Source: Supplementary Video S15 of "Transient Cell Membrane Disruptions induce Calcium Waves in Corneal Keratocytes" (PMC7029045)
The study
The authors use a multiphoton laser to make a small, transient tear in the plasma membrane of a single corneal stromal cell, and record calcium in the cells of the field. They work with cultured human and mouse stromal cells and with human corneal tissue, and test drugs and media affecting calcium sources, gap junctions, extracellular ATP and TRP channels.

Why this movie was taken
It is the control for the drug tests on human cells. Primary human corneal stromal cells (passage 3–6) are in DMEM with no drug. They are loaded with the calcium dye Cal-520-AM (green, brighter when calcium rises). The circle marks the laser target on the source cell: a 9 µm diameter region given a single 820 nm pulse at full power. Single panel, 20x objective, 50 scans at 1 scan per second (50 s). No scale bar or clock is visible in the two frames supplied; the exact frame of the pulse is not stated.

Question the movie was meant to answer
Without any drug, does calcium change in the targeted cell and in other cells of the field after the laser pulse, and if so when and where?

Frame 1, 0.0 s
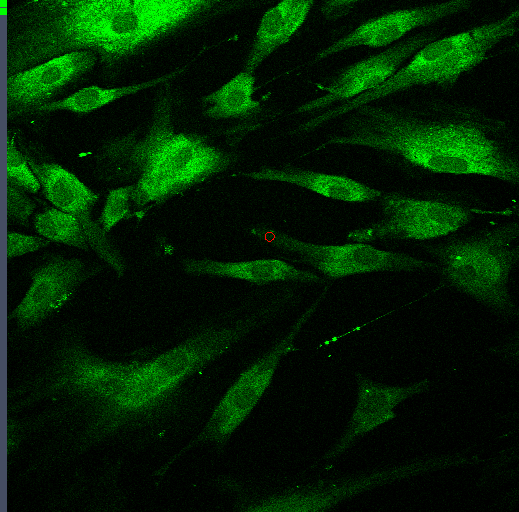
These human corneal stromal cells, which maintain collagen in the living cornea, have spread in culture as spindle-shaped and broad cells whose long processes reach or overlap neighbours. At rest, pumps hold cytosolic calcium near 100 nM, against roughly millimolar calcium in DMEM and a large store in the endoplasmic reticulum. A membrane tear should let calcium run down that gradient until the cell reseals. Whether neighbours respond tests communication: in other cell types, signals pass through gap junctions or by ATP released into the medium, which acts on purinergic receptors and can release stored calcium. With no drug present, these routes and TRP channels are all left available.

The cells appear to be at rest. Cal-520 signal is modest in most cell bodies, nuclei are mostly dimmer than the surrounding cytoplasm, and no bright focus or gradient marks the target, so the wound has probably not yet been made. The target lies on the thin process of a spindle cell, well away from its nucleus, while its opposite process extends toward a neighbour. Brightness differences between cells probably reflect dye loading and cell thickness as much as calcium, so each cell is best compared with itself. Bright beads along one fine process may be dye trapped in vesicles or a retraction fibre.

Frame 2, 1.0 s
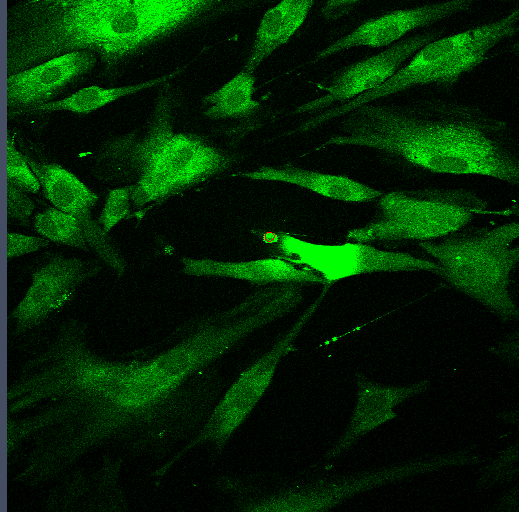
The wound has been made, and the source cell is flooding with calcium from the injured side. Cal-520 saturates its cytoplasm from within about 10–15 µm of the target to roughly the near edge of the nucleus, so this is a front caught in mid-travel. If the circle is to scale, the front is about 80–90 µm from the target within one scan interval. That seems far for buffered calcium diffusing alone, so release from the endoplasmic reticulum may be relaying the influx, though saturation hides the true gradient. Only a narrow gap beside the target has lost signal, probably through severing or dye loss, and the compact bright spot there could be laser-altered material.

The adjacent spindle cell responds too, most strongly on its side facing the source cell. A weaker change reaches further: the source cell's thin far half rises two- to threefold, and thin margins roughly double in the surrounding cells, including the broad lower cell, the broad cell beyond the uninjured tip and a slender cell with no visible contact with the source. Their thick centres barely change, and distant cells and their fine processes stay at rest, so a whole-field focus shift is unlikely. This may be a small, fast calcium rise that favours membrane-rich thin cytoplasm, but its speed over such distances is hard to explain by ATP diffusing in the medium, and a local focus change is not excluded.

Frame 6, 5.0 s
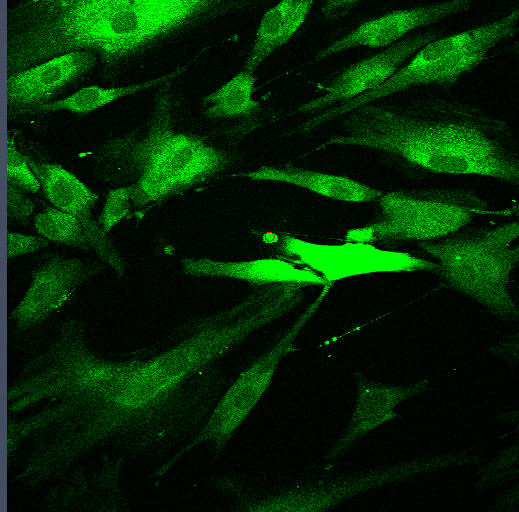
The calcium wave is now crossing the source cell and starting to engage its contacts. Its front advances toward the tip of the uninjured process at about 14–16 µm/s until 4 s and about 11 µm/s by 5 s, if the circle is to scale, covering some 55 µm in 4 s. In cytosolic extract, calcium spreads with a diffusion coefficient near 38 µm²/s (PMC9941478), which would carry it only about 25 µm in that time. Release from the endoplasmic reticulum relaying the signal is therefore likelier than diffusion alone, although saturated buffers would speed diffusion and the late slowing leaves it a share. The cytoplasm behind the front stays saturated, so resealing and calcium clearance cannot be judged.

The adjacent spindle cell's response deepens: Cal-520 saturates its end next to the source cell and the rise spreads toward its far end. A small foot at the edge of a second neighbour jumps between 3 and 5 s, a few seconds after the front passed it; a dark cleft separates the foot from the source cell, and the second neighbour's body holds its 1 s level. A lower spindle cell and the broad lower cell also begin to brighten where they meet this group. Starting at contacts suggests gap-junction transfer, though ATP released into narrow clefts could do the same. Distant cells show no clear rise.

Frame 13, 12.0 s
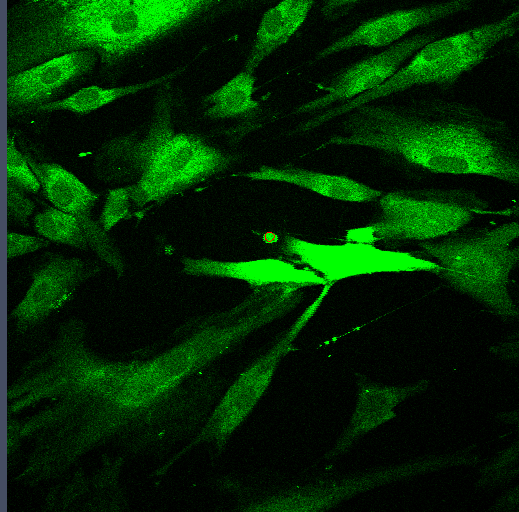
The calcium signal has filled the source cell and is passing into more of the cells that touch it. The front reached the tip of the uninjured process by about 8 s, yet the cell beyond that tip shows no clear further rise, so contact alone does not guarantee prompt transfer. At the opposite end, the source cell's thin wound-facing margin is already dimming and its saturated edge has drawn back several micrometres, the first hint of clearance, dye loss or retraction.

The lower spindle cell has joined in strongly: its thin process brightens scan by scan from the source-cell junction, fading toward a body still near its starting level. The adjacent spindle cell's saturated zone creeps toward its far end at about 3 µm/s, much more slowly than the source-cell wave. The broad lower cell's contact-side signal has about doubled since 1 s. These graded fronts suggest calcium or IP3 leaking through gap junctions, with little regeneration so far. Nearby cells without visible contact add little to their first-second margin rise, which argues against continuing, abundant ATP release.

The bright foot stays separated from the source cell by a dark cleft and lagged it by several seconds, while a dim bridge joins it to the second neighbour. It is therefore more likely part of that neighbour than a lamella of the source cell, although its signal still stops sharply at the bridge.

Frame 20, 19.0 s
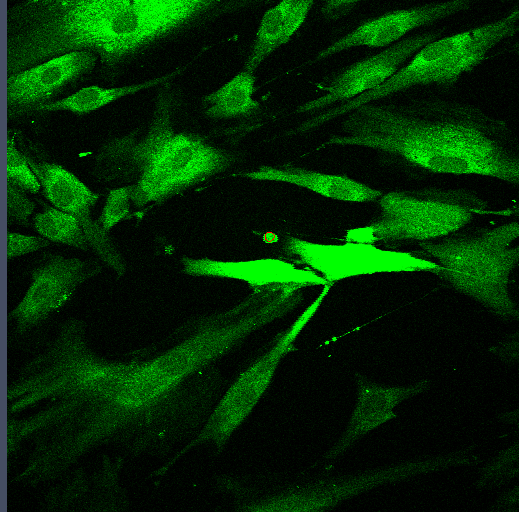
The calcium signal is deepening in the cells already recruited rather than strongly recruiting new ones. In the adjacent spindle cell, saturated Cal-520 creeps gradually toward the far end, whose tip stays dimmer. In the lower spindle cell, the process brightens from the source-cell junction until much of it saturates, and the rise now reaches the shoulder of a body still near its starting level. Both fronts cover about 20 µm in 7 s if the circle is to scale, several times slower than the source-cell wave. This fits continued supply through gap junctions, with diffusion, buffering and pumps shaping the gradient and little regenerative store release.

The source cell's body remains saturated about 18 s after wounding, so it sustains the gradient, but its wound-facing margin keeps dimming and the saturated edge has withdrawn by roughly 15–20 µm. Calcium clearance in this thin, pump-rich region is plausible; dye loss or retraction is also possible, so resealing remains unproven.

The bright foot still ends sharply, yet the second neighbour's body and neck are now about 10% above their 1 s level, against about 3% in distant cells, so a very weak transfer may have begun. The cell beyond the tip and the distant cells remain quiet, which does not favour widespread ATP signalling.

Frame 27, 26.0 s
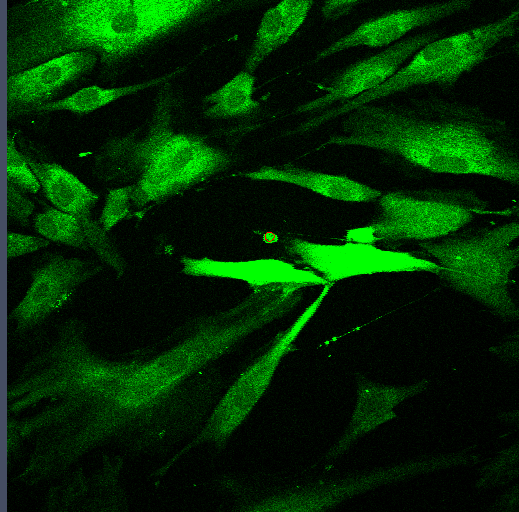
The calcium signal is still moving through the two strongly coupled neighbours while the source cell starts to lose it. In the adjacent spindle cell, saturated Cal-520 gains about 15 µm in 7 s, hardly slower than before, and nears a far tip that is brighter yet still graded. In the lower spindle cell, strong signal extends only about 10–15 µm farther down the process, less than in the previous interval, and the body brightens slightly. Slow, graded advance fits diffusion from the source-cell contacts, opposed by buffering and pumps, better than a fast self-renewing store-release wave.

The source cell's thin margin facing the wound has lost about half its signal, and the saturated edge now lies some 25 µm behind its starting position, although most of the body remains saturated about 25 s after wounding. Early clearance, dye loss or retraction could each do this, so it is not proof of resealing. The adjacent spindle cell's thin tail beside the source has also begun to dim, as expected if its supply is weakening.

No new cell clearly joins. The broad lower cell's contact-side signal has levelled off without spreading far, the second neighbour creeps up only slightly, and distant cells remain near baseline, so the strong response stays with cells near the source.

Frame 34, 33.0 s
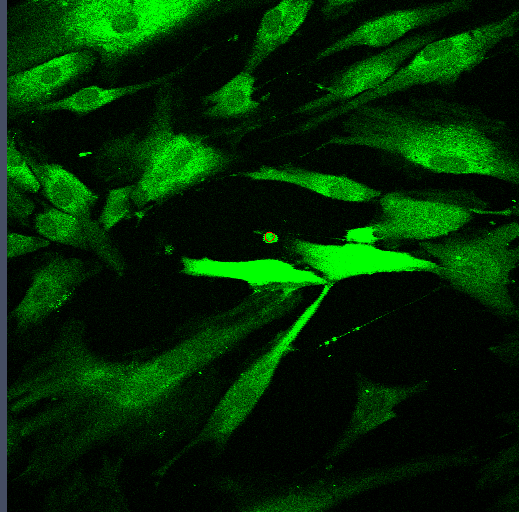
The calcium signal is approaching a plateau in the neighbours while the source cell goes on clearing. In the adjacent spindle cell, saturated Cal-520 gains only a few more micrometres, mainly because it has almost filled the cell, leaving a narrow graded rim at the far tip; its thin tail beside the source is slowly dimming. In the lower spindle cell, the strongest part of the process barely lengthens and keeps its width, so calcium or IP3 delivery and pumping may be close to balance there. Signal still builds modestly at the shoulder and in the body.

The source cell's saturated area is about a quarter smaller than at its peak by 33 s, with most of the loss at the thin wound-facing side. Thin regions have more membrane pumps per volume and leave saturation first, so clearance after reduced influx is plausible; dye loss or retraction remains possible, and resealing is still unproven.

No further cell clearly joins, although the second neighbour's neck beside the bright foot is now about 20% above its 1 s level. The quiet distant cells continue to favour local spread of the strong response.

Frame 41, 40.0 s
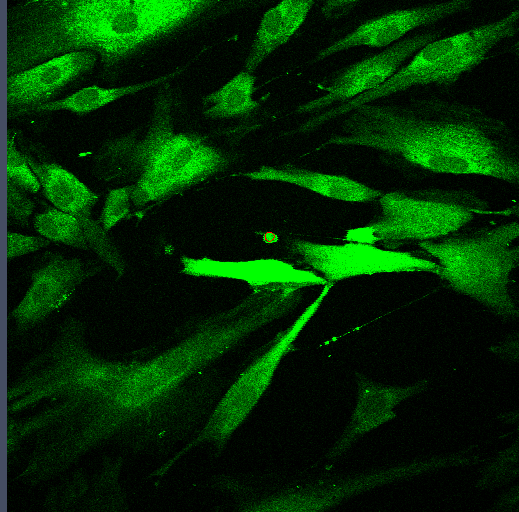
A new cell is responding strongly while the source cell clears calcium. The broad cell beyond the source cell's uninjured tip brightens from about 35 s and clearly by 39–40 s, nearly doubling along the edge that faces that tip, rising by about a third some 20 µm further in, and staying unchanged on the far side. The calcium front reached this contact by about 8 s, so this strong rise came nearly 30 s later. A weakly coupled gap junction could have let calcium or IP3 build up until stores began releasing; in an astrocyte model, too, IP3 passing through gap junctions must reach a threshold before the next cell releases calcium (PMC2928752). Local ATP remains possible.

In the source cell, the saturated zone has shrunk by about 40% from its peak, retreating from the wound-facing side and now also thinning toward the uninjured tip. Loss at both ends makes pumping, after reduced influx, more plausible than retraction at the wound alone, though dye loss could contribute and resealing is not proven. The lower spindle cell's process keeps its strong signal and its shoulder and body go on brightening, while the adjacent spindle cell stays saturated apart from its dimming near tail. The second neighbour's neck has also risen by more than a third since 1 s, a weak but real response beside the bright foot. Distant cells remain quiet.

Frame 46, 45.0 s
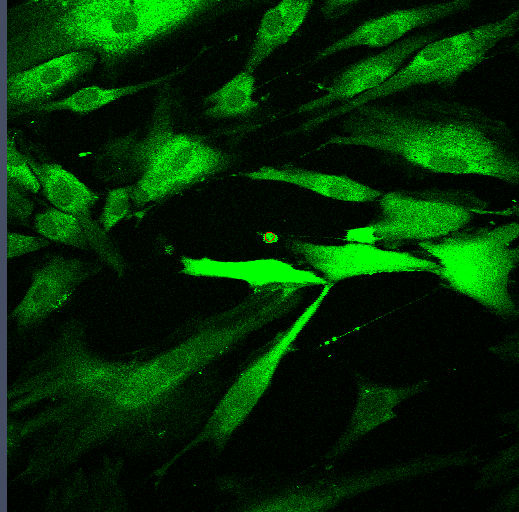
The late-responding broad cell is now carrying its own calcium wave. The rise starts at the edge facing the source cell's tip and sweeps away from it at about 8 µm/s if the circle is to scale, reaching the far side of the imaged body, some 50 µm on, by about 45 s. The thick interior saturates first, from about 43 s, because more dye lies there rather than because the wave began there. Signal behind the front more than doubles and stays high while the source cell's adjoining tip dims, so passive diffusion of calcium from that tip is a poor explanation. More likely, IP3 or a little calcium crossed a weak junction and triggered endoplasmic reticulum release that renews itself across the cell; local ATP could also have started it.

The source cell's saturated zone keeps shrinking from both ends toward its thick middle, strengthening the case for pumping after reduced influx, though dye loss remains possible. The bright foot stays saturated meanwhile, as expected if it is not part of the source cell's cytoplasm. In the lower spindle cell, strong signal is moving past the process into the shoulder and upper body. The adjacent spindle cell changes little, the second neighbour goes on rising slowly, and distant cells stay quiet.

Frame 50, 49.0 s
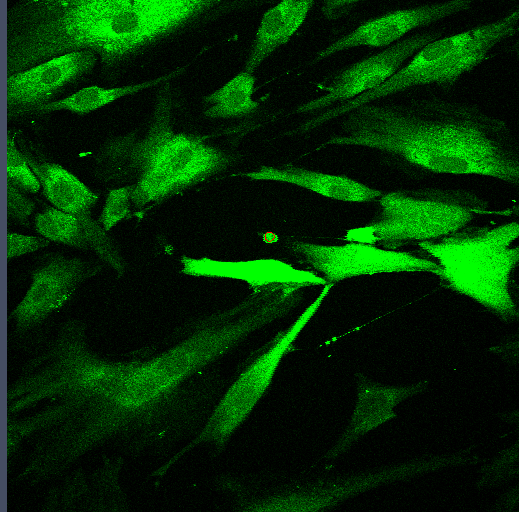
The late-responding broad cell's calcium wave has now swept through nearly its whole imaged body. From 45 to 49 s, Cal-520 climbs in the parts farthest from the source cell, including the arms at the far side, leaving graded signal mainly in thin margins. This spread occurs while the source cell keeps losing signal, especially near their contact, so endoplasmic reticulum release within the broad cell remains the likeliest engine, with the trigger (gap-junction IP3 or calcium, or local ATP) unresolved.

The source cell's saturated area has fallen to about a third of its peak, which fits continued clearance, with dye loss still possible. The adjacent spindle cell's body stays saturated, while its thin tail beside the source has lost about a quarter of its peak signal; weakening supply could explain the tail, and slow clearance, its own release or simple saturation the body. The lower spindle cell goes on responding: strong signal now occupies its shoulder, and its body is about 50% brighter than at 1 s. The second neighbour's neck is about 60% brighter, grading into a body raised by about a quarter. The foot also stays saturated.

Distant cells remain quiet to the end, so without drug the strong response is local, with one contact recruited late, two neighbours still rising and recovery incomplete.

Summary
Corneal stromal cells keep cytosolic calcium low, so a membrane tear lets calcium run in from the medium, and nearby cells can pick up the signal. Resting at 0 s, the source cell was wounded by 1 s: Cal-520 saturated from the struck side to the nucleus, and the front reached the opposite tip by about 8 s at roughly 11–16 µm/s. That pace suggests endoplasmic reticulum release helped relay it. Also by 1 s, thin margins of the surrounding cells roughly doubled in brightness while distant cells did not change. The adjacent spindle cell responded from 1 s and was nearly filled by 26 s. The lower spindle cell's process responded from about 5 s and clearly by 12 s; its body rose slowly, by about 50% at 49 s. These slow, graded fronts fit gap-junction transfer. The broad cell beyond the uninjured tip brightened from about 35 s at its contact edge, and a wave then crossed it at about 8 µm/s, nearly filling it by 49 s. The source cell's wound-facing margin dimmed from the first 12 s, and its saturated area fell to about a third of its peak by 49 s, probably through pumping after reduced influx; resealing is not proven. Distant cells stayed quiet.

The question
Yes: without drug, calcium rises in the targeted cell and in several cells near it. The source cell responds by 1 s and is filling at 5 s. The adjacent spindle cell follows from 1 to 26 s, the lower spindle cell from about 5 s with its body still rising at 49 s, the bright foot from about 4 s, the broad lower cell at its contact side from the first seconds, and the broad cell beyond the tip from about 35 s (40 and 49 s). The second neighbour rises weakly, most at its neck. One slender cell without visible contact shares the early margin rise; distant cells show no clear rise within 50 s. The movie answers when and where clearly for the strong responders. It answers only partly for the early margin rise, whose cause is unknown, for the foot, and for recovery, hidden by saturation and the early end. It cannot separate gap junctions from ATP.

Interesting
1. The broad cell fires nearly 30 s after the front reached its contact, while the source cell is losing signal, and the wave runs from the contact edge across the cell. This suggests a slowly reached threshold for its own store release. Confident of the delay and direction, less of the trigger. Test with thapsigargin, an IP3-receptor blocker, gap-junction block and apyrase.

2. Thin margins of the surrounding cells roughly double within the first scan interval and stay up, while thick centres and distant cells barely change. A similar step appears in the paper's 18α-GA movie (S19) and its calcium-supplemented movie (S1), but in the apyrase movie (S20) it stays with the struck cell and its immediate neighbours. That hints at extracellular ATP, yet each is a single field and the spread looks too fast for ATP diffusing. Confident of the step, low confidence in its cause; a local focus change is possible. Test with faster, three-dimensional imaging and a calcium-insensitive dye.

3. The bright foot jumps at 4–5 s, stays saturated to 49 s and meets, through a dim bridge, a second neighbour that rises only slowly. A cleft and the delay argue against its being source cytoplasm; it may be a nearly closed-off part of that neighbour. Moderate to low confidence. Test with membrane labels in different cells and photobleaching recovery between foot and body.

